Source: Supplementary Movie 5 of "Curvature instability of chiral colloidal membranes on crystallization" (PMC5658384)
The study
The authors assemble purified filamentous M13KO7 viruses (chiral rods, 1.2 µm long, 6.6 nm wide) into membranes one rod length thick, using the non-adsorbing polymer PEG 35k, which pushes the rods together side by side. They test how the state and shape of the membranes depend on the strength of this attraction, which rises with PEG concentration and with cooling. There are no living cells.

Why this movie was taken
It is one of several movies following single membranes over time as temperature is lowered. For this type of experiment the paper gives 22 mg/ml PEG and cooling from 30 to 15 °C; the exact temperature at each frame is not stated. The single panel appears to be a differential interference contrast view of a membrane lying face-on; grey shading reflects optical gradients, not a fluorescent marker. The printed clock runs from 00:00 to 01:09, apparently minutes:seconds. Scale bar 10 µm.

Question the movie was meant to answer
Does the membrane's interior, outline or flatness change during cooling, and if so where and when?

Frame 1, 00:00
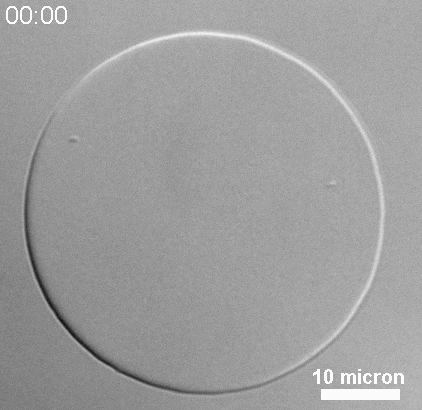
This membrane is a single layer of M13KO7 viruses standing side by side, so we look down on the ends of the rods. At roughly 45 µm across, it probably holds around ten million of them. PEG coils cannot enter the narrow gaps between neighbouring rods, and the osmotic pressure of the excluded polymer pushes the viruses together. In related fd-virus membranes at moderate attraction, the rods still diffuse past one another, making the layer a two-dimensional liquid. Rods at the rim have fewer neighbours and cost energy, which gives the edge a line tension, and the rods' chirality lets them twist there.

Cooling strengthens the attraction, so the experiment asks whether the rods stay fluid or pack into a more ordered state, and whether the outline and flatness survive. Cooling may also alter the chiral twist, a second possible route to shape change.

For now, the membrane looks relaxed: its outline is smooth and almost circular, as expected when line tension can minimise the perimeter of a fluid sheet. The interior is even, apart from two small inclusions of unknown nature, with no internal boundary or wrinkle. That fits a flat fluid membrane, although one still frame cannot show rod mobility. The opposite shading of opposing rims is the DIC gradient, not tilt.

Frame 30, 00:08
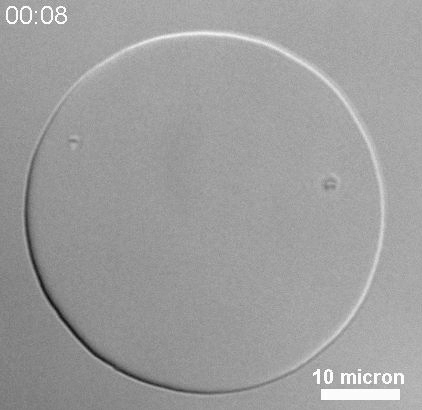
The membrane still behaves as a relaxed sheet over this interval, but it is changing at the two small inclusions. Both barely show until about 00:04; then the one on the side of the brighter rim becomes more distinct, and the other follows by 00:07. By 00:08 each is a ringed spot, the first roughly 2 µm across and the stronger of the two. Both stay nearly in place.

One possibility is that attraction has become strong enough for rods to reorder locally, with each inclusion lowering the barrier to a more tightly packed state. Rods tilting or shifting along their length around a trapped particle could also make such a spot, and a slight focus shift can add rings, so this is not yet evidence of a phase change.

Elsewhere the interior stays uniform and the diameter is unchanged. The rim shows only small, reversing undulations, probably thermal, which suggests its rods can still rearrange and line tension keeps it rounded.

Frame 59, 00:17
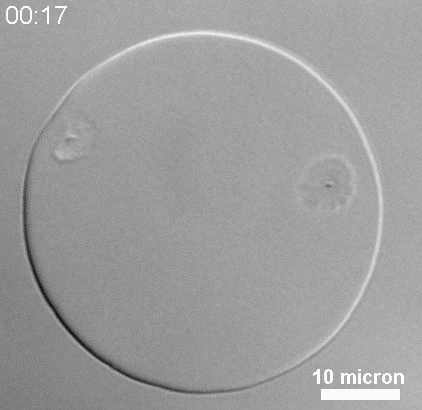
The membrane is now converting locally from one state to another: each inclusion has seeded a domain that spreads outward through the sheet. The domain near the brighter rim grows from about 2 to 7 µm across, and its partner lags at roughly 5–6 µm. Their fronts advance a few tenths of a micrometre per second, with no obvious pause.

Sustained growth from fixed centres makes focus drift or static distortion around particles unlikely. It fits heterogeneous nucleation, probably of a more tightly packed, perhaps crystalline, array that stronger depletion attraction now favours. DIC cannot show packing, so a spreading tilt or out-of-plane deformation remains possible. The lobed fronts and mottled interiors suggest the new state does not form as a smooth, flat patch.

By 00:15–00:17 the rim beside the lagging domain flattens, perhaps because densification draws neighbouring rods inward. Elsewhere the interior stays uniform and the rim rounded, so most of the sheet is probably still fluid.

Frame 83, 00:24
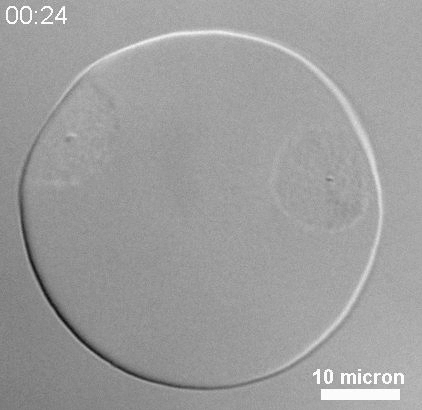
The two domains keep consuming the fluid sheet, and the one lagging near the darker rim has now reached the edge. It meets the rim at about 00:18, then spreads along it to roughly 15 µm long and 7–8 µm deep. The rim there becomes a nearly straight facet with a blunt corner at one end. Line tension should round a fluid edge, so the converted rods probably resist flow, supporting a solid-like packing.

The other domain reaches 12–13 µm across. Its front advances about 0.5 µm/s toward the interior but only about 0.35 µm/s toward the rim, leaving its seed off-centre. Edge rods, already tilted by twist, may be harder to incorporate.

From about 00:21–00:22 the rim beside this domain also flattens and broadens before the front arrives. Inward pull from densification could explain the flattening, but the broadening suggests rods tilting or the sheet leaving its plane. No third domain appears, so nucleation still seems limited to the inclusions.

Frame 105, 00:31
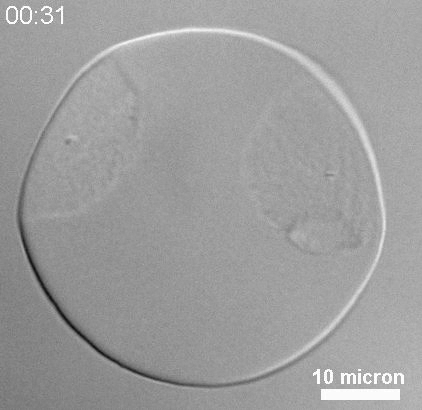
The two domains go on consuming the fluid sheet at a steady pace, and together they now fill about a quarter of it. The inner front of the domain near the brighter rim advances about 0.6 µm/s, that of the edge-bound domain about 0.4 µm/s. The edge-bound domain spans about 23 µm, and both blunt rim corners travel with the points where its front meets the edge. These corners point outward, whereas tension along the front would tend to pull the rim inward there, so conversion itself is probably reshaping the edge. The sheet is now about 1 µm longer across its two domains than at the start, yet its face-on area is unchanged within about 1%, so any gain in packing density must be small or masked.

In the other domain, a distinct lobe appears at one end from about 00:26–00:27 and grows to roughly 9 by 4–5 µm. A sharp, relief-like border separates it from its parent, while streaks roughly parallel to the rim appear between seed and edge. A grain packed along another orientation could explain this, as could buckling or rods offset along their length; DIC cannot tell which. The adjacent rim now has a corner too, and its broadened stretch, about twice its earlier thickness, moves ahead of the domain's other end, suggesting that tilt or bending precedes conversion.

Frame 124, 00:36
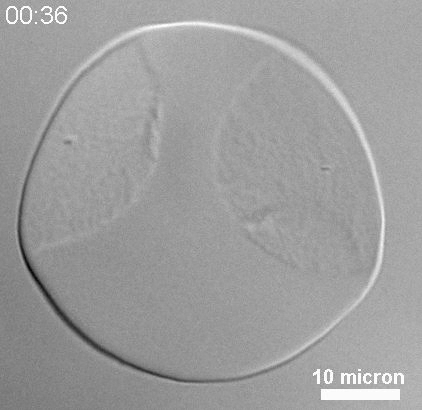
The two domains are taking over the remaining fluid and together now occupy roughly 45% of the sheet, while the unconverted bridge between them narrows from about 13 to 7 µm. The domain near the brighter rim still advances inward at about 0.6–0.65 µm/s, as in the previous interval, and its partner at about 0.5 µm/s. Only the points where the edge-bound front meets the rim speed up clearly, from about 0.6 to 0.8 µm/s, so this domain now spans about 31 µm. A front whose inward speed stays constant suggests that adding rods at the interface sets the pace and that attraction is no longer rising quickly: a companion membrane was already labelled 15 °C before its first domain appeared.

The lobe keeps enlarging, but much of its border with its parent fades, leaving a kinked ridge at the inner end. From about 00:34 a similar relief-like streak develops along the edge-bound domain's inner front, reaching roughly 8 µm. These features probably mark packing mismatch or local buckling; the fading argues against a fixed grain boundary along the lobe's whole border.

Beyond the advancing corners, rim still bordering uniform sheet is straightening too, and slightly broadens beside the edge-bound domain. The two seeds also move about half a micrometre closer together, although the sheet's area hardly changes. Conversion therefore disturbs material ahead of its fronts, drawing the domains together through the fluid bridge by slightly denser packing or by bending out of plane.

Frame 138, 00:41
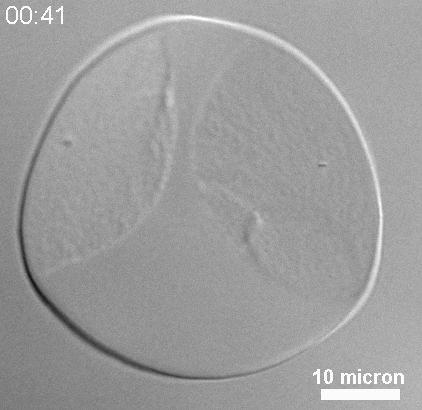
The two domains have almost closed the fluid bridge between them, which narrows steadily from about 7 to 2 µm, and they now hold a little over half the membrane. They have not yet touched. The edge-bound domain spans about 34 µm along the rim. Its inner front moves roughly 0.4–0.5 µm/s and its partner's about 0.65 µm/s, so the gap closes at about 1.1–1.2 µm/s, much as before. Neither front slows as the bridge shrinks, so the domains do not visibly hinder each other's growth before contact. Their seeds do draw another 0.4 µm together, as expected if conversion pulls on the fluid between them.

The kinked ridge stays nearly in place while conversion passes around it. From about 00:39 a second ridge extends from it toward the bridge, reaching about 8 µm, with newly converted material on its outer side. This looks like a mismatch locked in between patches, though buckling remains possible. The edge-bound domain's streak instead travels with its front, suggesting strain at the front.

The rim bordering remaining fluid bulges slightly at the bridge's outer end, and its darker stretch broadens ahead of the front. Edge tilt or out-of-plane bending therefore probably still precedes conversion, with little net shrinkage of the face-on area.

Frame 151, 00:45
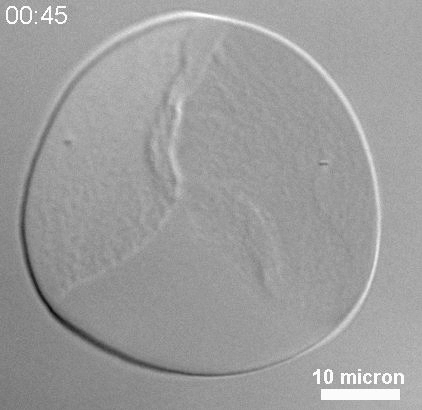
The two domains have collided, and the membrane is now building a ridge where they meet instead of merging smoothly. Contact comes at about 00:42, and the seam then closes in both directions to about 13 µm. It cuts the fluid into a wedge at the rim, shrinking from about 10 to 4–5 µm wide, and a large pocket opposite; about 70% of the sheet is now converted.

The seam sharpens after contact, with wavy streaks beside it in the edge-bound domain. Misaligned packing alone would give little DIC contrast, so the rods are probably stepped along their length or the sheet has buckled. A companion membrane of nearly achiral rods crystallises with fine texture but without such ridges, so the chirality of these rods probably helps drive the relief. The domains also differ in broad shading, perhaps because they slope differently.

The older ridge loses its kink, merges with its extension into an arc and lengthens toward the pocket, so my "locked-in" mismatch now looks doubtful; an adjustable crease fits better. The membrane narrows about half a micrometre across the seam, but its diagonals lengthen and its area holds. The two seeds also stop approaching each other once the domains touch. The sheet is thus being reshaped rather than shrinking at the seam, as if contact had locked the two solids together.

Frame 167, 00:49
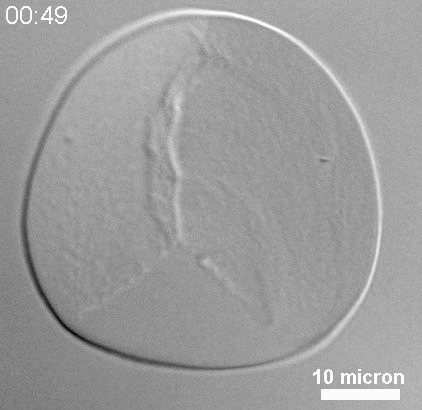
The two domains are closing on the last fluid from both ends of their collision line, lengthening the ridge between them instead of healing it. About 85% of the membrane now appears converted. Where both fronts meet the large pocket, the seam tip advances about 6 µm in 4 s, faster than either front because two oblique fronts zip together there. At the opposite rim, the wedge shrinks to roughly 2 µm amid fresh, angled streaks.

A second relief line lengthens alongside the seam, 3–4 µm into the edge-bound domain. This makes a corrugated band, easier to explain by buckling or stepped rods than by a simple packing boundary.

The older arc fades except at its end by the front, further supporting an adjustable crease. At about 00:49, a streak of 6–7 µm abruptly sharpens along the partner domain's front near the junction, perhaps stress released by local buckling.

The rim around the remaining fluid flattens and moves inward by under 1 µm, consistent with conversion pulling on the fluid.

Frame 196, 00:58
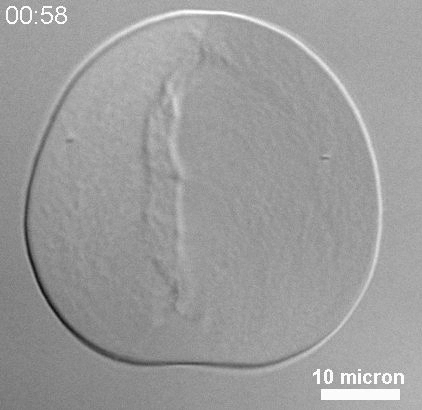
The last fluid is being squeezed into a small pocket at the rim as the two domains zip shut, leaving over 95% of the sheet apparently converted. The seam tip advances about 9 µm, or roughly 1 µm/s, close to its earlier pace.

The rim beside this fluid flattens by about 00:54, then dents slightly inward between two blunt shoulders by 00:58. Line tension alone would round a fluid edge, so conversion is probably pulling it in. Denser packing may draw rods out of a shrinking reservoir whose neighbours cannot easily flow to replace them; out-of-plane bending could contribute. In a companion membrane converted by a single domain, the rim around the last fluid also flattens and dents, so this does not need two domains to meet.

About 00:53 a stretch of the dark rim broadens again ahead of the edge-bound front, but unlike earlier ones it stays broad as the front reaches and passes it. Lasting broadening in converted material favours a rim bent out of plane over a brief tilt of fluid edge rods.

The streak along the partner's front joins the seam by 00:51, then fades as the front moves on, and the older arc fades to a faint trace. The corrugated collision band persists and lengthens. Single-domain creases can therefore relax, whereas mismatch between domains apparently cannot, at least on this timescale.

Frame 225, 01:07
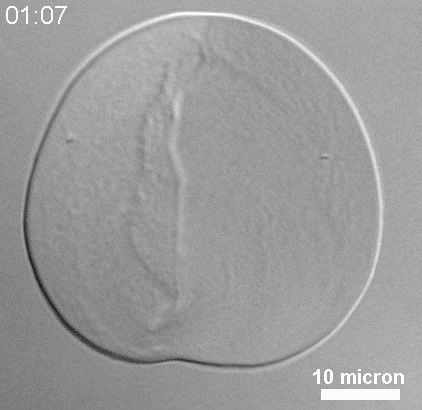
The membrane has probably finished converting: its last fluid pocket disappears around 01:03. As the fronts close on the rim, the shallow dent sharpens by 01:01 into a small notch about half a micrometre deep, and it persists to 01:07. A fluid sheet would probably heal such a cusp, so its survival supports a solid-like interior; in a companion solid membrane with labelled rods, interior rods are immobile although edge rods still diffuse. Contraction of the last trapped rods could have pulled the notch in. A companion membrane with one domain also ends with a dented rim where conversion finished, so a groove between mismatched domains is not required, and here the seam's opposite end has no comparable notch.

The seam does not run straight into the notch. It ends in a short hooked fold, which forms at its tip around 00:59 and then stays. From this tip a faint curved band moves into the already converted partner domain and fades by about 01:06, probably a spreading bend rather than another conversion front.

The interior keeps adjusting. In the edge-bound domain, the lower part of the second relief line bows about 2 µm away from the seam, while a short cross-streak fades. My earlier note made the collision band sound too fixed: its folds can shift, although the main seam remains. Slow redistribution of buckling fits better than static misaligned packing, but rod offsets remain possible. Overall width and area hardly change, so the adjustment happens mainly as relief within the sheet.

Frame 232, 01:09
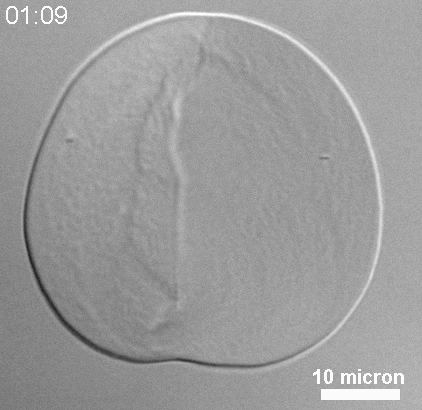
The converted membrane has now settled into a nearly steady shape: no new front, ridge or domain appears, and the rim keeps its shallow notch and blunt outline. A fluid sheet would probably have begun smoothing that cusp over the 6–8 s since it formed, so the interior still appears solid-like, though two more seconds add little. One stretch of the darker rim remains about a third thicker than at the start, probably because it is still bent out of plane.

The main seam keeps its position and kink, while the weaker folds beside it flicker. The second relief line and its fine streaks sharpen, blur and intermittently seem to link to the kink without net displacement. Shallow buckles could fluctuate this way, but image noise contributes, so I would soften my earlier "slow redistribution": only the bowing before 01:07 is clear net movement.

Overall, conversion began at the two inclusions, faceted the outline, and left relief concentrated where the domains collided, with the width still about 45 µm and the area within about 1% of its starting value. Fluid-to-crystal packing driven by stronger depletion attraction remains the likeliest cause. A companion movie supports it: labelled rods diffuse in a fluid membrane at 25 °C but stay fixed inside a solid one at 15 °C. Immobility alone does not show lattice order, which would need X-ray scattering.

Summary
The membrane is a one-rod-thick sheet of M13KO7 viruses, which the osmotic pressure of excluded PEG pushes side by side; line tension rounds it while its rods can flow. At 00:00 it is nearly circular and uniform, apart from two inclusions. From about 00:05–00:08 each inclusion seeds a domain, probably of tighter, crystalline packing favoured as cooling strengthens attraction. Inner fronts start at a few tenths of a µm/s, then hold a nearly constant 0.6–0.7 µm/s in one domain and 0.4–0.5 in the other. One domain reaches the rim at about 00:18 and flattens it, with blunt corners moving alongside the front. Creases appear at or near the fronts from about 00:26, and several later fade. The domains collide at about 00:42 and leave a raised or stepped seam that lengthens as they consume the remaining fluid. The last pocket disappears around 01:03 and the rim keeps a small notch. By 01:09 the membrane is about 1.3 µm shorter along the seam but nearly 1 µm longer on its diagonals, with its face-on area unchanged within about 1%.

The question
Yes: interior, outline and probably flatness all change. The interior converts outward from the two inclusions, starting at 00:05–00:08 (clear at 00:24) and finishing around 01:03. The outline facets from about 00:15, has corners at 00:41, and ends blunt and notched at 01:09. Relief appears near the fronts from about 00:26 and concentrates along the collision seam after 00:42 (00:49, 01:09). The movie answers where and when clearly, but what changed only partly: DIC cannot show rod packing, or separate buckling from rods stepped along their length. Companion movies help. Labelled rods diffuse in a fluid membrane at 25 °C but are fixed inside a solid one at 15 °C, and a membrane converted at 15 °C melts again at 30 °C. With no temperature per frame, this movie alone cannot tie onset to a temperature.

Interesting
First, no domain starts away from the inclusions, suggesting they lower a nucleation barrier in an otherwise metastable fluid. The authors' three-domain membrane also converts from visible specks, at different times. I am fairly confident of the location, less of the cause. Test: compare onset temperatures in filtered samples and in membranes seeded with beads.

Second, creases within one domain mostly fade, whereas the seam survives to the end. Mismatched lattices or heights may trap strain where domains meet. Chirality probably matters too, because a nearly achiral companion membrane stays flat as it crystallises. I am moderately confident; persistence is followed for under 30 s. Test: map height by interference microscopy, and make two-domain collisions in achiral membranes to see whether a seam still forms.

Third, the two seeds draw about 1.2 µm (3–4%) together between 00:24 and 00:41, while fluid still separates the domains, then stop once the domains touch. Meanwhile the rim flattens and broadens ahead of the fronts, and one stretch of the darker rim is still thick at 01:09. Denser packing may pull on the remaining fluid, but the area hardly changes and out-of-plane bending would also shorten the projected distance. I am unsure which dominates. Test: tracer beads for in-plane strain, with confocal height maps and polarized-light maps of edge tilt.

